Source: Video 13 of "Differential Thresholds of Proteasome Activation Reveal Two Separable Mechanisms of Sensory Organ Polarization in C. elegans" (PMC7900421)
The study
The authors film living C. elegans embryos by spinning disk confocal microscopy to ask how the mouth, pharynx and head sensory organs take shape, and what a proteasome activator, RPN-6.1, does in this.

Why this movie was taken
It is part of the description of normal development, with no RNAi or ablation. A wild-type embryo (label N2) is filmed from lima bean to twofold stage. It expresses membrane-bound GFP (GFP::CAAX) under the pha-4 promoter, which outlines cells of the alimentary system, including the arcade cells, the ring cells that link mouth epidermis and pharynx in the finished animal. There is one panel, with GFP in grey; the printed words "arcade" (red) and "gut" (blue) appear to be a colour key for highlighted structures. The related figure uses maximum projections of confocal stacks. The clock runs from 00:00 to 03:15, apparently hours:minutes, about 5 min per frame. The white scale bar is probably 5 µm, as in the companion movies.

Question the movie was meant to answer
Do the arcade cells change shape, position or contacts with their neighbours as the embryo elongates, and if so, how?

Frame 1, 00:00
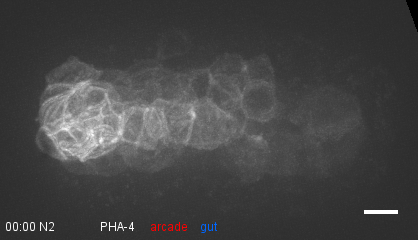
The embryo is building the front of its digestive tract, a tube that must eventually open through the mouth. PHA-4, a FoxA transcription factor, specifies pharyngeal and arcade cells and is also active in the gut, so its promoter drives membrane GFP along the whole alimentary system. From other work, nine arcade cells lie between the pharyngeal primordium and the head epidermis. They later become epithelial and join into rings that couple the two, giving a continuous lumen. The movie asks how these cells change shape, position and contacts as the embryo elongates.

At lima bean stage the system is still a set of packed cells rather than a visible open tube. The strongest GFP outlines a rounded anterior cluster, roughly 12 µm across if the bar is 5 µm, where crowded, overlapping membranes fit a pharyngeal primordium with arcade cells probably at its front. Behind it, broader cells with transverse boundaries form a dimmer column. This column is still about three times brighter than the cells at the embryo's rear, so it is more likely posterior pharynx than intestine. Larger outlined cells farther back could be intestine, hindgut or other pha-4-expressing cells. No arcade cell is marked yet, and projection stacks membranes from different depths, so I cannot assign individual arcade cells or judge their contacts here.

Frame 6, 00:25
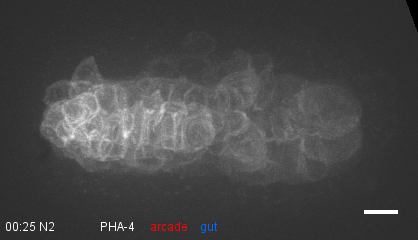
The foregut primordium is reorganizing from a front-heavy cluster into a more even series of cells, probably by rearrangement, possibly with some late divisions. The tightly packed anterior membranes give way to larger, separable outlines and lose some of their brightness, while the posterior column behind them brightens until both are equal and shows many narrow, transversely stacked boundaries. The cluster and column together do not lengthen: they shorten slightly, to about 25 µm. Rounded cells in this column around 00:15 could be in mitosis, but I cannot follow any into two daughters. Membrane patterns change strongly every 5 min, so shifts of cells in depth could also bring different ones into view.

A broad cell at the anterior flank rounds up by 00:20 and a pointed wedge occupies its place at 00:25, consistent with active protrusion or pulling by neighbours if it is the same cell.

Farther back, large cells now meet along a lengthwise boundary, as paired intestinal cells would. No arcade cell is marked, so arcade contacts remain unresolved.

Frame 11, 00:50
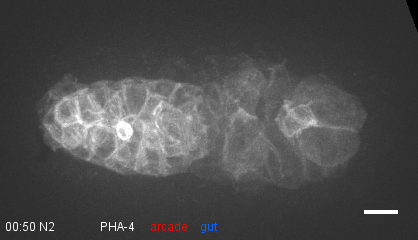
The pharyngeal primordium is probably polarizing into an epithelium. Its stacked membranes give way, mostly between 00:30 and 00:40, to wedge-shaped cells that run from a smooth outer contour toward a shared midline. In other work, pharyngeal cells form left and right plates whose junction becomes apical, and apical constriction then makes the cells wedge-shaped (PMC3764189); no lumen is visible yet. Some embryo rolling is possible, but the boundary between the paired rear cells stays near the body's midline, which argues against a large roll. The primordium stays about 24 µm long as it becomes a compact spindle.

Near the midline, a small rounded cell present at 00:45 shrinks to a bright body about 2.5 µm across by 00:50. This suggests an apoptotic corpse with condensed membrane, though a small cell in mitosis is possible.

At the rear, a bright small-cell cluster emerges from 00:35 ahead of two large paired cells, perhaps hindgut beside posterior intestine. The anterior wedge is gone by 00:35, so it shows no lasting protrusion. Dim, ragged cells capping the primordium are arcade candidates, still unmarked.

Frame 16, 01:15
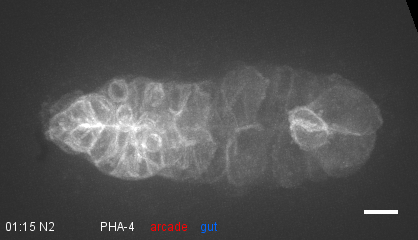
The pharyngeal primordium is consolidating its midline, probably by gathering apical surfaces and early junctions where the lumen will later open. Separate membrane segments join by 01:00 into a nearly continuous bright line, and by 01:15 paired wedge-shaped cells converge on it from both sides. GFP::CAAX marks all membrane, so the brightness could reflect crowded membranes as much as apical specialization. The front narrows into a cone ahead of a broader bulge, suggesting regional shaping of the foregut.

The bright rounded body drifts about 3–4 µm rearward by 01:00, then loses its distinct brightness among overlapping round outlines. More round cells appear at the flanks by 01:15. Corpses being cleared fit this, but my apoptosis reading is less secure, since late mitoses are also possible.

Midbody cells meet at a short midline contact from 00:55, as left-right intestinal pairs would. The suspected hindgut cluster resolves into two cells sharing a bright interface. The dim anterior cap persists; arcade contacts remain unresolved.

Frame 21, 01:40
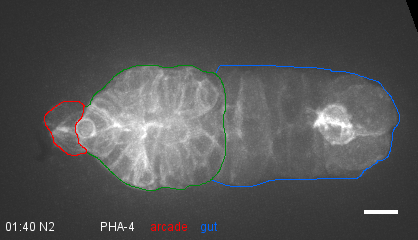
The arcade cells are now a distinct group between the pharynx and the embryo's front, and the authors outline them from 01:30. Their location supports my dim-cap candidates. The arcade front hardly moves, while the bright pharyngeal front sits about 4 µm farther back, mostly by 01:30. The pharynx probably withdraws: in other work its tip retracts from the embryo's front as its cells constrict apically (PMC7544503). Arcade cells rearranging ahead of it, or rolling, could contribute. By 01:35 arcade membranes converge in a bright wedge near the midline, perhaps early gathering of future apical surfaces, though crowded membranes would look similar. Arcade and pharynx still abut.

The unnamed middle outline, evidently pharynx, includes the posterior column. Pharyngeal cells broaden it from about 15 to 18 µm and fan radially around the midline. A round cell about 3 µm across appears at the arcade border only at 01:40; its fate is unknown.

The gut lengthens rearward. The suspected hindgut pair shifts steadily back about 4 µm, and its shared interface brightens, perhaps as an apical contact forms.

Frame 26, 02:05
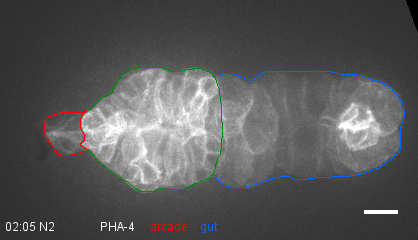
The arcade cells are drawing together around the midline while keeping their contact with the pharynx. The group narrows from about 8 to 6.5 µm, mostly by 01:55, yet stays roughly 6 µm long, with about 1 µm of scatter between drawn outlines. Its midline wedge becomes a thin membrane line from the front tip toward the pharynx. This alignment would suit cells preparing to epithelialize around a shared axis, but GFP::CAAX cannot show polarity, and turning of the group remains possible. The pharynx withdraws no further.

The anterior pharynx narrows into a cone with densely crowded membranes, as cells probably become wedge-shaped there. A rounded outline stays at the arcade border through 02:05, nested inside a larger one at 01:45 and 01:50. Nothing shows that the border cell died or divided, but overlap prevents calling it the same cell throughout.

The suspected hindgut moves steadily about 3 µm rearward until 02:00, while the gut's end barely advances. Internal membranes appear in both halves, so my "two cells" was probably too few; division or overlap could explain this. Large oval cells now stand out behind the pharynx, perhaps anterior intestinal cells changing arrangement.

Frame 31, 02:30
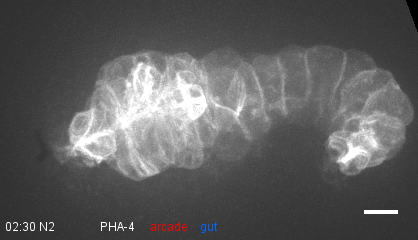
The tail is folded ventrally as the embryo elongates, and the posterior gut bends with it. Up to 02:25 the body looks straight; at 02:30 the gut arches and its bright posterior cluster lies at the end of a hook. A bend this large within 5 min is most likely the embryo rolling from a dorsal or ventral view to its side. The tail was probably already folded in depth, so my "rearward" hindgut movement may partly reflect foreshortening.

Before the roll, the arcade group shortens from about 6 to 4 µm, mostly after 02:15, without widening, as the pharyngeal front advances about 1 µm. Compaction or tilting could explain this, but their contact persists. At 02:30 arcade cells are no longer outlined. Dim material still lies ahead of the bright pharyngeal front, at the distance along the body where arcade cells were outlined 5 min earlier, and is the likely arcade. The two bright cells behind it match the front of the pharynx in place and brightness.

Pharyngeal membranes at one flank become a long strand reaching the midline by 02:25, suggesting radial cell elongation. The side view shows the pharyngeal midline as a thick continuous band, with crosswise boundaries between successive intestinal cells behind it.

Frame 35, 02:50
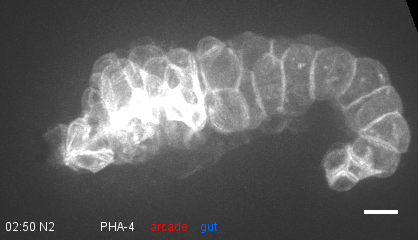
The pharynx and intestine now look like parts of one epithelial tube, and the pharyngeal tip lies closer to the embryo's front, though the embryo kept turning until about 02:40, so some cells appear by rotation.

Two cells persistently share the bright tip, which shifts about 2.5 µm forward and ventrally. They are nearly three times brighter than the arcade cells were when outlined, and they stand where the front of the pharynx was, so they are probably anterior pharynx. Dim membranes stay ahead of them in every frame, about 2.5 µm deep, and are the better arcade candidates. The ventral tip cell lengthens from about 6 to 7 µm by 02:35, during the turn, so this may be a change of view. A membrane line runs from the tip back toward the pharyngeal midline.

That midline band becomes broad and saturated by 02:40. This suits gathered apical membrane, but overlap in this view could do the same; no lumen is distinguishable. A straight bright border, sharp by 02:40, separates pharynx from intestine, probably near the future valve. Behind it, two rounded cells lie side by side, as in the multicellular first intestinal ring. Puncta inside intestinal cells from 02:35 could be vesicles or autofluorescent gut granules.

By 02:50 hindgut cells meet at branched junctions, and the tail hook deepens about 2 µm.

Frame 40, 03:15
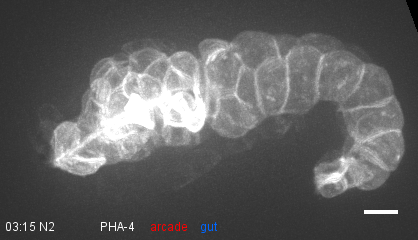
The pharynx is lengthening toward the mouth. Its bright tip moves about 1.5 µm forward while its border with the intestine stays in place. In other work the pharynx becomes linked to the mouth between comma and 1.5-fold stage, then stretches as the embryo elongates (PMC4395870). The dim membranes ahead of the tip, the likely arcade cells, thin from about 2.5 to 2 µm, as if compacted between pharynx and epidermis, although glow from the bright cells blurs this edge.

The line from the tip to the pharyngeal midline, already traceable at 02:50, becomes stronger and unbroken by 03:10, about 10 µm long. It suits apical surfaces aligned along the front of the pharynx. GFP::CAAX cannot prove polarity or an open lumen, and the line could be elongated cell processes seen edge-on.

The ventral tip cell keeps roughly its length, 7 to 7.5 µm, while the dorsal one becomes broader and rounder. Its pointed corner at 03:00 disappears by 03:05, so it is no lasting protrusion.

Pharyngeal membrane resolves into two bright domains as the gap between them narrows, probably early shaping of the two-lobed pharynx; overall signal barely falls, so bleaching is unlikely to explain it. The hindgut end advances about 1.5 µm toward the head as the tail hook extends, and its branched junctions gather into a bright band by 03:00, perhaps also apical.

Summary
PHA-4-expressing cells build the digestive tract by turning packed cells into polarized tissue around one axis. At 00:00 the foregut primordium is a crowded anterior cluster with a column of posterior pharynx behind it. From about 00:30 to 01:15 pharyngeal cells become wedge-shaped and converge on a midline, where other work places their apical surfaces. By 01:40 they fan radially, with the outlined arcade cells in front and the gut behind. The arcade group narrows by about 01:55 and gains a midline membrane line, then shortens after 02:15, while still touching the pharynx. By 02:30 the gut is seen bent with the tail, but the embryo had rolled, so folding probably began earlier. Intestinal cells then show crosswise boundaries, behind a sharp pharyngeal border by 02:40. From 02:50 to 03:15 the pharyngeal tip advances about 1.5 µm, a line from the tip to the pharyngeal midline strengthens until unbroken by 03:10, and the pharynx resolves into two domains. This suits aligned apical surfaces, but GFP::CAAX marks all membrane, and no open lumen is visible.

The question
The movie answers partly. While outlined, the arcade group changes shape, from about 8 to 6.5 µm wide (01:40–02:05) and then from about 6 to 4 µm long (02:05–02:25), which could be compaction or tilting. Its front barely moves before the roll; the pharyngeal front lies about 4 µm farther back by 01:30, then advances about 1 µm. Contact with the pharynx persists. After 02:30 nothing is outlined. The two bright tip cells match the front of the pharynx in place and brightness, so the arcade is probably the dim layer ahead of them. That layer thins from about 2.5 to 2 µm as the tip advances, which would continue the shortening. Individual arcade cells, their junctions and epidermal neighbours, which lack the marker, remain unresolved.

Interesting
First, the pharyngeal midline is nearly continuous by 01:00, while a midline line crosses the arcade group only between 01:35 and 02:05, suggesting that organization spreads forward. I am moderately sure of the order, but small rolls or crowded membranes could have hidden an earlier arcade line. Imaging PAR-6 and the junction protein AJM-1 with an arcade-specific membrane marker would test it.

Second, a small cell near the pharyngeal midline condenses to a bright body at 00:50, then drifts and fades into its neighbours. It could be an apoptotic corpse being engulfed; confidence is low, since pharyngeal cells also complete their last divisions around the time they polarize (PMC6983721). A histone marker and CED-1::GFP, with ced-3 mutants, would distinguish these.

Third, hindgut membranes gather at a bright interface by 01:40 and into a band by 03:00, perhaps an independent site of apical assembly at the tract's rear. The brightening is clear, but its meaning is uncertain because membranes overlap. PAR-6 or ERM-1 imaging, in single planes, would show whether it is apical.

